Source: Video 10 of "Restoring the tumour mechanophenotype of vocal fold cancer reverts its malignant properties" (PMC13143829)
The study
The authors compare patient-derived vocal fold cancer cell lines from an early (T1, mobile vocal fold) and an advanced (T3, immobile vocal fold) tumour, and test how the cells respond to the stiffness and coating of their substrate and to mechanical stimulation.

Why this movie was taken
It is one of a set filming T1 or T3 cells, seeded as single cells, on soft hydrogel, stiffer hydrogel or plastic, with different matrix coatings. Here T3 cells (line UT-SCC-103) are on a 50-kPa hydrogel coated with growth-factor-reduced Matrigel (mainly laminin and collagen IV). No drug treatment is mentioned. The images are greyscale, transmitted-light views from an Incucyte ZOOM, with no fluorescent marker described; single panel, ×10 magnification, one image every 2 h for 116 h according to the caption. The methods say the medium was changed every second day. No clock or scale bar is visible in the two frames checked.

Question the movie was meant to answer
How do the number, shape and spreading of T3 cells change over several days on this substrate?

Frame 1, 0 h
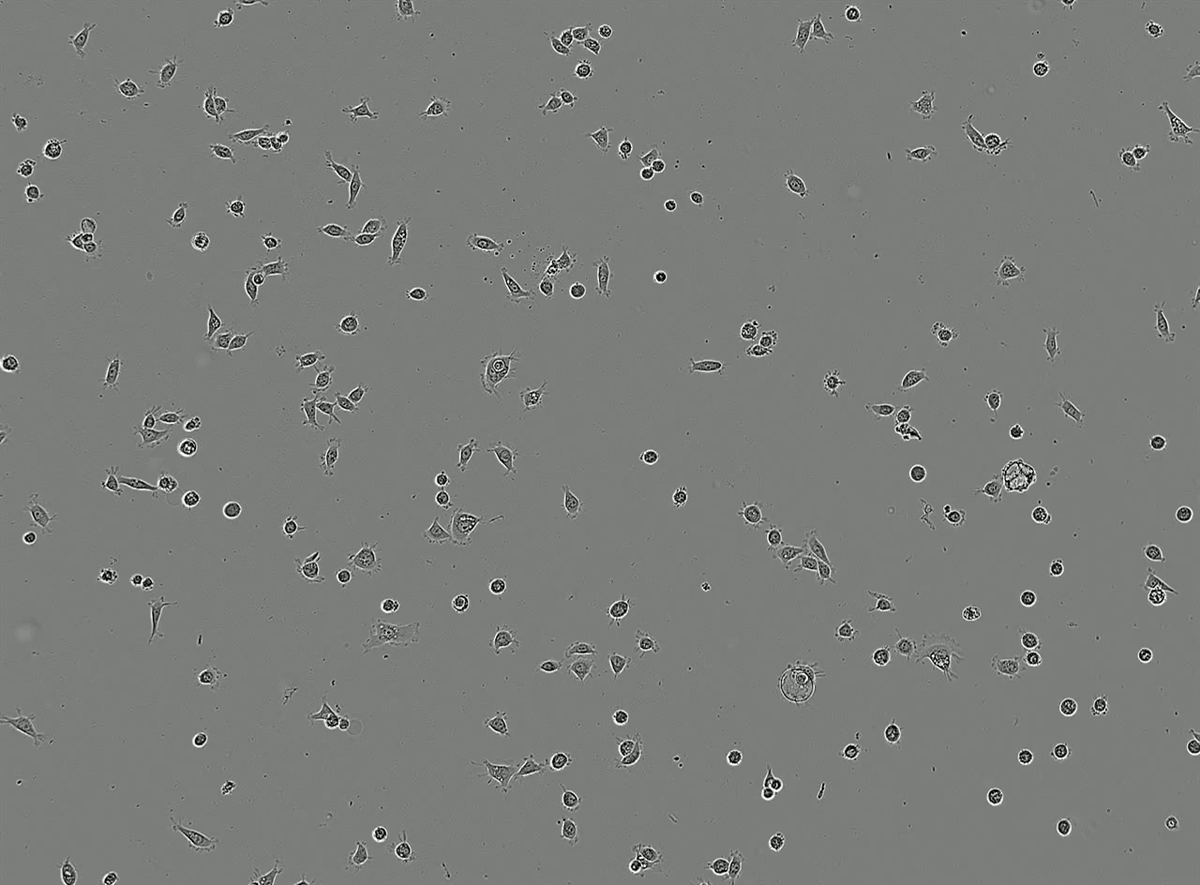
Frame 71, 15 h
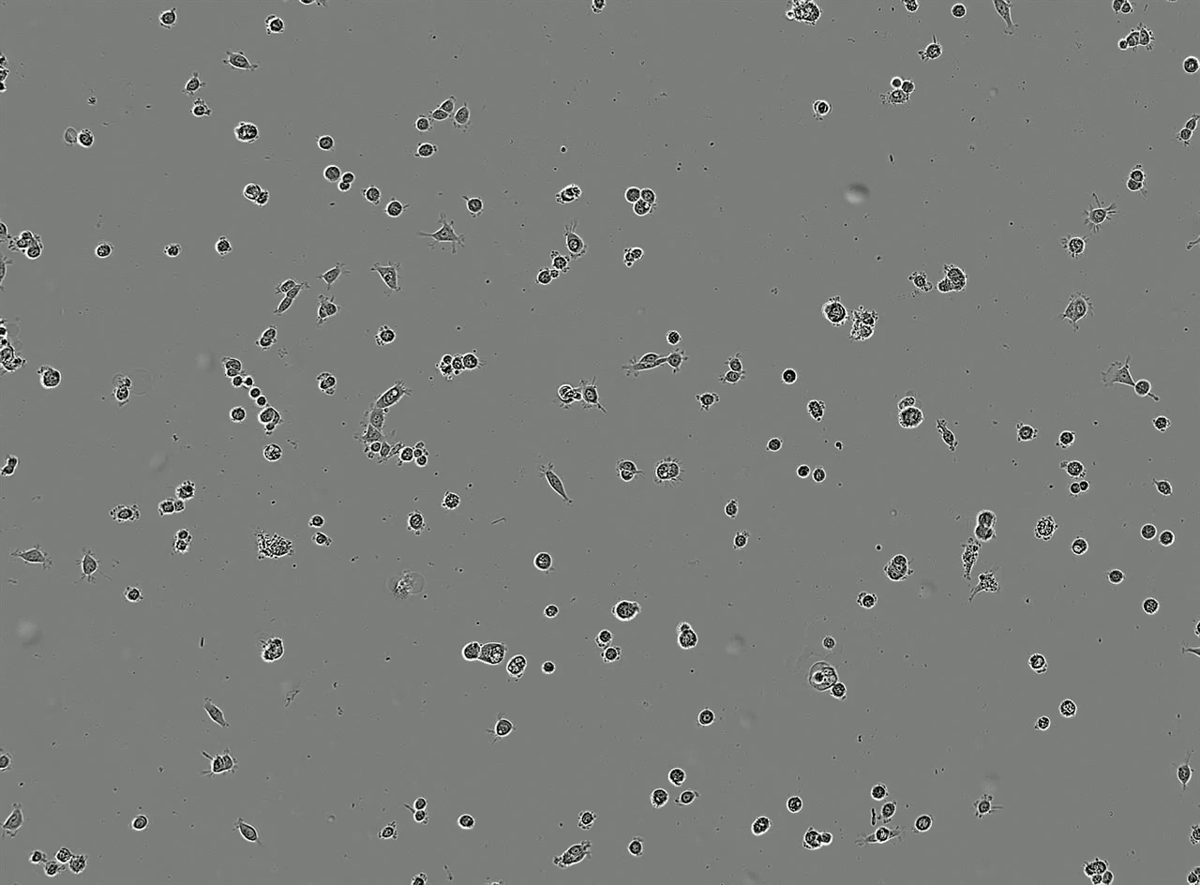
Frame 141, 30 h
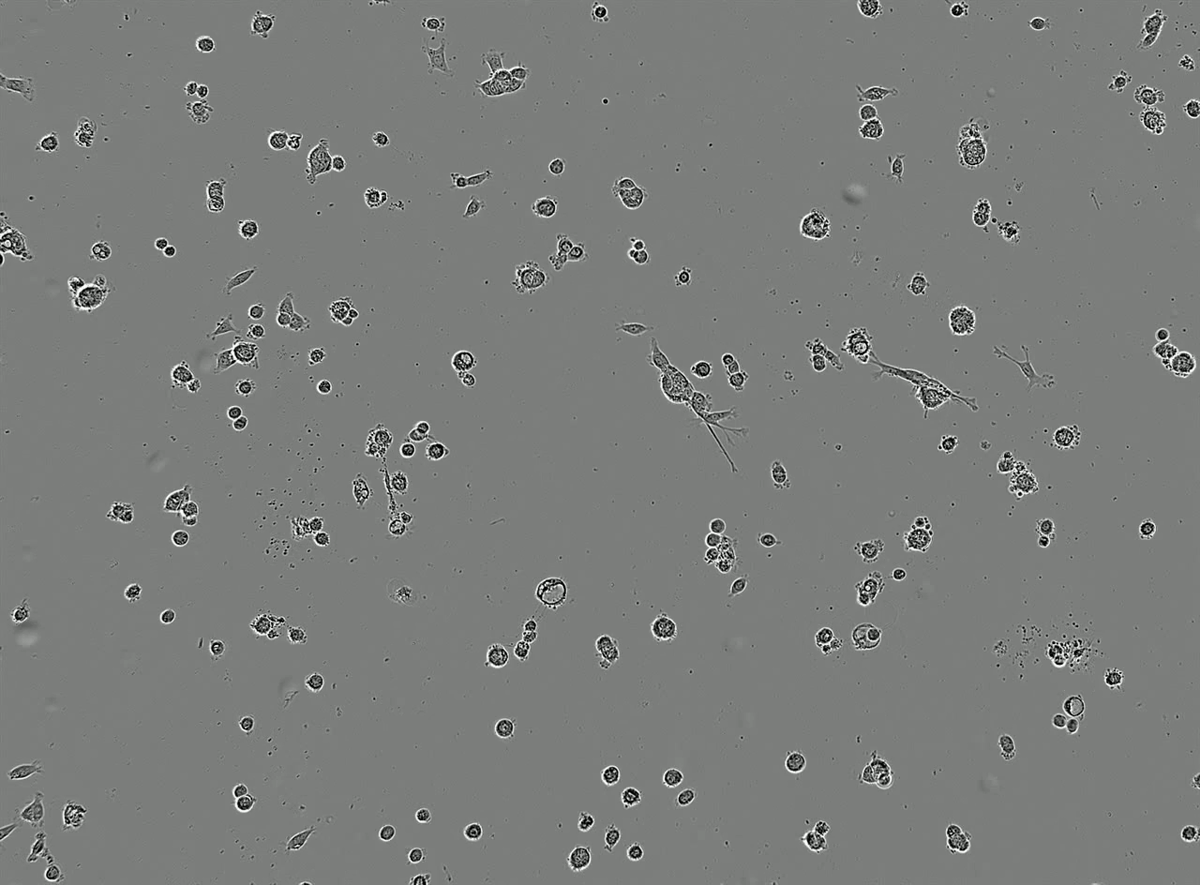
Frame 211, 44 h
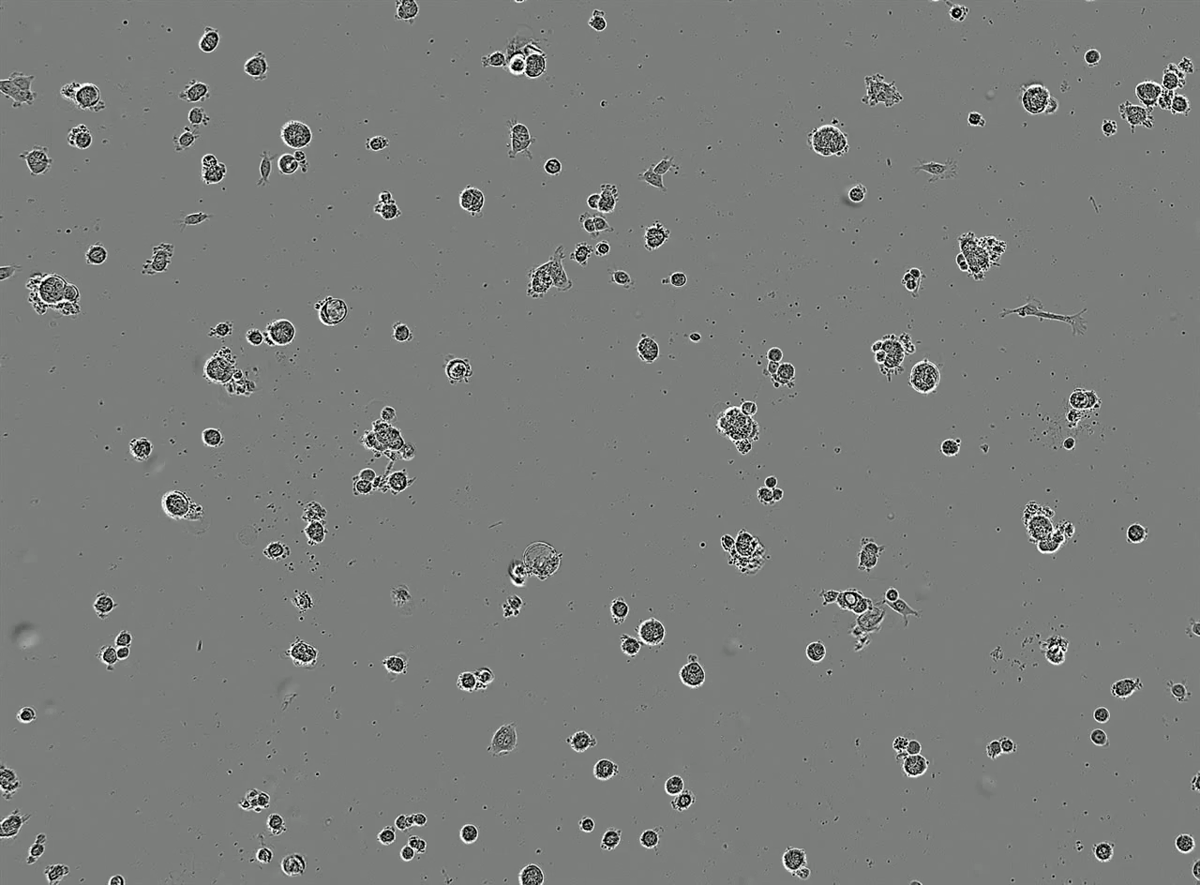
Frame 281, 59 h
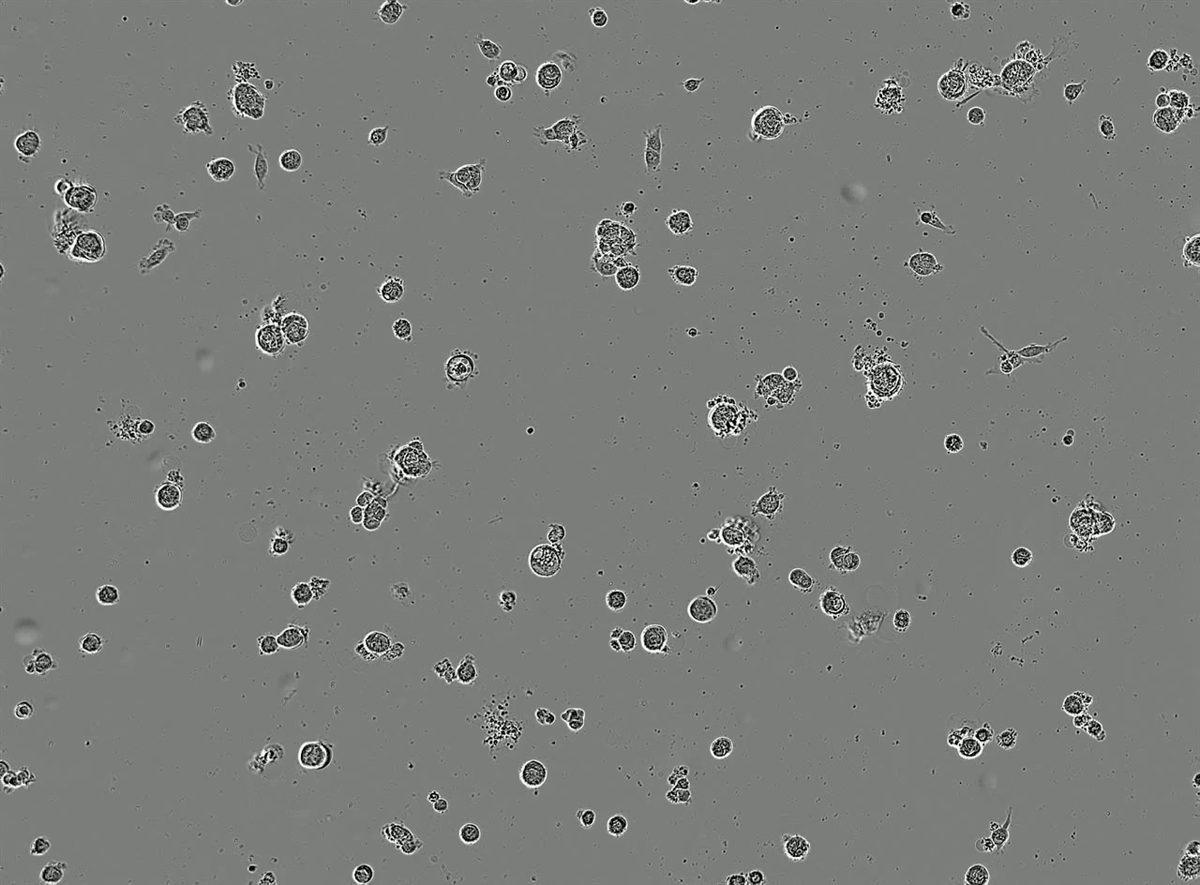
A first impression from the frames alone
T3 cells lose spreading over time: many are flattened or spiky at 0 h, then round up and clump. Frames: at 0-3 h many cells are spindle-shaped, polygonal or spiky. By about 20-30 h most bodies are compact spheres, pairs or lumpy clusters, and spread cells are a minority. Established knowledge: freshly seeded cells on a stiff ligand-coated surface usually go from round to spread, so a population that starts partly spread and then lets go is unusual. Inference: the hold may be lost rather than never formed. Cells could strip or digest the Matrigel film, the coating could peel from the gel, or contractility and cell-cell adhesion could rise until they beat adhesion (a dewetting-like transition). The background does not say which. General stress or a slow coating failure in the well could look the same.

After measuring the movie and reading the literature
T3 cancer cells start spread, then round up
In one filmed well, advanced vocal fold cancer cells on a stiff coated gel went from about half spread to about one in six spread within 15 hours and later gathered into compact balls, while the same cells on coated plastic stayed flat; why they let go was not tested.

What is not tested comes first: nothing in these movies reports adhesion, force, coating or viability, each condition is one well, and cells were not tracked one by one through the first 15 h. The cause is therefore inference.

What is seen is clear. T3 cells on the 50-kPa Matrigel gel begin as a mix of flat spindles, spiky polygons and round cells, and most then become compact. Blind scoring of shuffled crops gave 16/41 spread at the first frame and 4/38 at 15 h (p=0.004). At 30 h it was 7/33, not significantly below the start (p=0.13). A classifier built on those scores gave 69 of 133 spread at the first frame, 21 of 131 at 15 h and 23 of 108 at 30 h. The change is mostly over by 12-15 h, sooner than first described. Simple shape measures missed it.

The total hardly moves to 15 h while spread cells fall by 48 and round ones rise by 46, which fits conversion better than departure. Later, objects become fewer and larger, and one neighbourhood shows touching flat cells drawing up into balls.

Both T3 movies on 50-kPa gel lose spreading, the collagen/fibronectin one more slowly and only at p=0.06 in the blind set. Neither T3 plastic movie does. T3 on 0.5 kPa are round from the start. T1 on 50-kPa Matrigel form sheets, but their spread fraction dips to 0.59 at 59 h before recovering, so stage dependence is not claimed.

Small isolated objects round up too (0.56 of 48 to 0.83 of 53), so contact may not be the trigger, though earlier contact between frames cannot be excluded. A weak hold on gel-bound ligand fits best. A coating fault that T3 tolerate poorly, digestion of the film, cell-cell tension and stress remain open; debris does increase.

The paper's Extended Data Fig. 3c,f already show T3 as round clusters and T1 as sheets on 50-kPa Matrigel, while the text says spreading is better on stiff than soft. I found no time course of shape in the passages read. Flat-to-compact change on coated gels is known, as in RAS-driven dewetting of confluent sheets (PMC8514103). What is left as new is the order of events in sparse T3 cells on a stiff gel: a modest addition that needs replicate wells.

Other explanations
1. Coating unstable or sparse on the gel, tolerated less by T3 (about 0.25). For: both T3 50-kPa gel movies lose spreading, 0 of 2 plastic do. T1 also dips to 0.59 at 59 h, which fits a gel-wide effect. Against: T1 recovers and forms sheets. A purely one-well fault is less likely because the authors' fixed T3 samples on 50-kPa Matrigel (caption: three biological replicates) also show balls.
2. T3 cells digest or strip the film (about 0.1). For: progressive. Against: T3 keep spreading on Matrigel plastic. No direct test.
3. Dewetting by cell-cell adhesion and contractility as the starter (about 0.15; likelier for the later merging). For: a check. Against: small isolated objects round as well, with the caveat above.
4. Stress or death (about 0.15 as contributor). For: debris 1/42 to 9/42 crops by 30 h, blebs. Against: balls enlarge with smooth edges and segmented area does not fall. No viability marker.
5. Drift, focus, replacement or mitosis (below 0.05). Against: stable background, constant total to 15 h; over 80% round at 15 h is too many for mitosis.

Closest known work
Nearest for these cells: PMC13143829 (source, opened): rounded T3 clusters on 50-kPa Matrigel as an end state (Ext. Data Fig. 3c,f). Left as new: the order in time, spread first, round by about 15 h, balls later.
Nearest for the process: PMC8514103 (opened): HRAS induction in confined MCF10A sheets on 12-kPa collagen-coated gel gives flat-to-3D active dewetting, with lowered integrin b1 in the bottom layer, blocked by ROCK or myosin inhibition. Differs: confluent, patterned, oncogene switched on; here sparse cells, uninduced, 50 kPa.
PMC7001941 (opened): time-lapse of glioma cells aggregating and compacting on soft PEG gels. Differs: brain-soft gel, not a stiff basement-membrane-coated gel.
PMC5940803 (opened): ovarian cancer cells spread more, and spheroids disaggregate more, on stiffer gels; opposite direction.
PMC2944843 (opened): cancer lines differ in rigidity dependence; mPanc96 spreads poorly on soft and rigid gels. No loss of earlier spreading in the passages read.
PMC7780802 (search opening only): iPSCs round on Matrigel, flat on laminin-511-E8.

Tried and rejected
Eccentricity and circularity showed no change over 0-30 h, because pairs of round cells are also elongated; replaced by blind scoring. A first large run returned nothing. Blind 0 vs 30 h (p=0.13) and 0 vs 6 h (p=0.31) not significant. Classifier overestimates spread at 30 h in held-out frames (main 0.32 against 0.23; collagen/fibronectin gel 0.44 against 0.29). Its spread fraction climbs late in the main movie (0.28 at frame 501) and in the 0.5-kPa T3 movie (to 0.50); attributed to debris and cell trails but not checked, so not used. It was not trained on T1, 0.5-kPa or collagen/fibronectin-plastic crops; those rest also on direct viewing. A stage-dependent claim was dropped: one T1 line, which itself dips to 0.59. Cell-by-cell tracking over 0-15 h was not done; cells move too far in 2 h.

